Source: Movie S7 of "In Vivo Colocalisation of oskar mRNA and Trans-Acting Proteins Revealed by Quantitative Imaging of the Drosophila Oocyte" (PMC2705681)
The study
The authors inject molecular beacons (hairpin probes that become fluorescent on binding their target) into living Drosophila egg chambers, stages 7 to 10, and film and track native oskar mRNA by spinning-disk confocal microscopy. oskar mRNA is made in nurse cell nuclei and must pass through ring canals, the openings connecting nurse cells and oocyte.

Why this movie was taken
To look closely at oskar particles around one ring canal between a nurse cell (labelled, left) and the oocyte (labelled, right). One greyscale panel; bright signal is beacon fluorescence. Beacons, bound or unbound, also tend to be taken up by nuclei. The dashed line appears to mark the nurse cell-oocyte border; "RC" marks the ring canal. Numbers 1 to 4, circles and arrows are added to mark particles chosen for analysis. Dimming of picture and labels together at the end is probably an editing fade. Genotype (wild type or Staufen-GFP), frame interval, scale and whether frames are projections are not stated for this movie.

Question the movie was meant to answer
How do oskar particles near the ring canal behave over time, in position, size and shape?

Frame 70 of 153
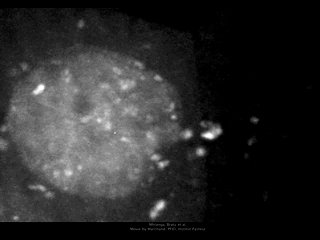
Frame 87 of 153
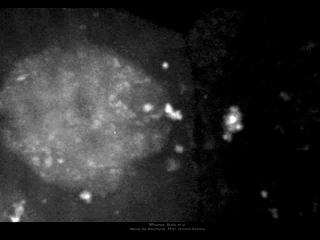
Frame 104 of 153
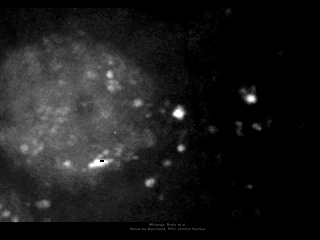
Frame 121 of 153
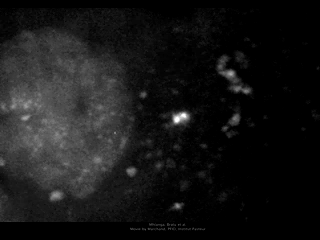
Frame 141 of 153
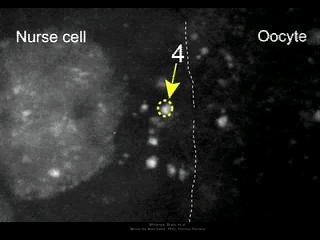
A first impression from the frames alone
Entered oskar cargo appears to follow a curved path: inward, then steadily along the border and back toward it. In the frames, the assembly goes inward until about 90. It then shifts sideways in the same direction in nearly every sampled frame (94, 104, 109, 112, 116, 120, 127, 131) and returns toward the border, breaking into fainter bodies. Over the same frames the lower oocyte cluster and particle 4 show no comparable sideways shift, so stage drift is a poor explanation. My notes called this motion undirected, and the consistent direction argues against that. It is known that the oocyte has a dense anterior and cortical microtubule array and slow cytoplasmic motion at these stages. The inference is that cargo may be handed to tracks or local flow running along the anterior cortex instead of going straight toward the interior. Identity through the branching and dimming is the weak point.

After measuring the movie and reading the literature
One oskar clump's wandering path after entry
After squeezing into the fly egg cell, one large clump of oskar messenger RNA moved inward and sideways, then lingered and drifted back toward the border; this is one clump in one movie, and what carried it was not tested.

What is missing comes first. Telling flow from tracks needs an inert tracer, labelled microtubules or motor reduction, and volumes; none exists here. The one substitute, whether neighbours move alike, came out mostly against a broad shared flow.

Once a big oskar body has squeezed into the oocyte, does it run along the anterior edge? The first reader saw one body, probably carrying particle 2, go in, slide steadily along the border and return. This is 1 body in 1 movie.

The body and its general path are real. Frames 83-118 show it almost continuously. By frame 105 it has moved 27 px inward and 39 px sideways, 10 of 13 steps sideways, about 5.5 um on the Fig. 4 bar. Inward and sideways motion occur together, an oblique entry rather than a turn. Particle 4, at the canal, stays within a few pixels from 92 to 122, so stage drift does not easily make the path over those frames.

The steadiness fails. From 105 to 125 it gains 14 px sideways with 9 of 20 steps in that direction. The last gain partly comes from the tracker choosing the top fragment of a split object. Overall p is 0.02, uncorrected for choosing a directed-looking path. About a quarter of the return to the border is tissue drift. The branching probably includes a second body arriving at about 120 and leaving, an inferred link.

What carries it is open. Of 27 linked neighbours, 17 share the sideways direction, 14 the borderward one and 9 both; in 82-93 inner neighbours do not share the run at all. Against that, speed fits slow flow: taking about 38 s per point from the paper's 'up to 45 min', the early net is about 11 nm/s, against 14-15 nm/s measured, with patterns changing over 4.4 min. Motor runs reach 1 um/s and large granules move with nearby organelles. Microtubules parallel to the anterior cortex exist, so tracks are not excluded. I put local flow with Brownian motion at 45%, tracks at 25%, identity change late at 20%, drift or shape change at 10%.

In S8 the one comparable body veers slightly the opposite way and breaks up by the canal: 0 of 1 repeats.

Fig. 4A displays the body unlabelled. The paper attributes oocyte motion to motors or flows, maps flow in Fig. 3B and reports aggregates gaining and losing particles, but I did not find this path described. Fig. 2 and 5 were not opened. Beside PMC2585615, what remains new is one example path.

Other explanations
(a) Motor transport or tethering along cortex-parallel microtubules (about 25%): for, the early run is consistent and not shared by neighbours, and microtubules near the anterior mostly run parallel to that cortex (PMC5125753). Against, fast oskar runs reach 1 um/s, roughly 50 times faster than the inferred step; no steady later run. Coarse sampling could hide brief runs.
(b) Identity swap or merging of different bodies after about 118 (about 20% as the main cause of the late path): for, the joining arm at 120, dimming at 123, tracker jump at 126-128. It cannot explain 83-113, which is continuous.
(c) Stage drift or tissue shape change (about 10% as the full cause): for, canal and particle 4 shift about 14 px left and 9-15 px up late; nucleus top 53 to 31 and right edge 169 to 118; summed nucleus phase correlation reached about 23 px upward, the same direction as the assembly. Against, particle 4 stays within a few px in 92-122, nucleus bottom and dark spot hardly move, and neighbours move differently. My regional correlations disagreed, so drift is bounded by particle 4, not fully corrected.

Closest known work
Nearest: PMC2585615 (opened in passages): oskar/GFP-Stau particles move in all directions, fast runs to 1 um/s; many others move slowly on irregular paths with the flows; large granules move with neighbouring organelles. Same: slow, irregular large-cargo motion. Differs: not followed from canal exit, and its large granules are thought to be an overexpression effect.
PMC4580948 (opened in passages): flow 13.7-15.3 nm/s, 4.4 min decorrelation; matches size and duration of the drift. PMC5125753 (opened in passages): bicoid particles near the anterior show little directional bias; microtubules mostly parallel to the cortex; different RNA and speed. PMC8896832 (abstract only): cortical dynein moves bulk cytoplasm through ring canals.
Left as new: only one example path of a large beacon-labelled oskar body after canal exit.

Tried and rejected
Nucleus phase correlation and regional cross-correlation as drift estimates: lag-1 and lag-3 sums disagree and edge regions are dominated by particles, though the method recovered an artificial 2,-3 px shift. Border edge from intensity profiles failed as contrast faded; particle 4 and the drawn canal gap were used instead. Seeded threshold track after about 118 not trusted because it jumps among fragments; group centroid used. S8 automatic track contaminated by labels, judged by eye. My first version said neighbours support shared flow; counting the tracks (9 of 27 sharing both directions, early run not shared) does not bear that out, so it was withdrawn.

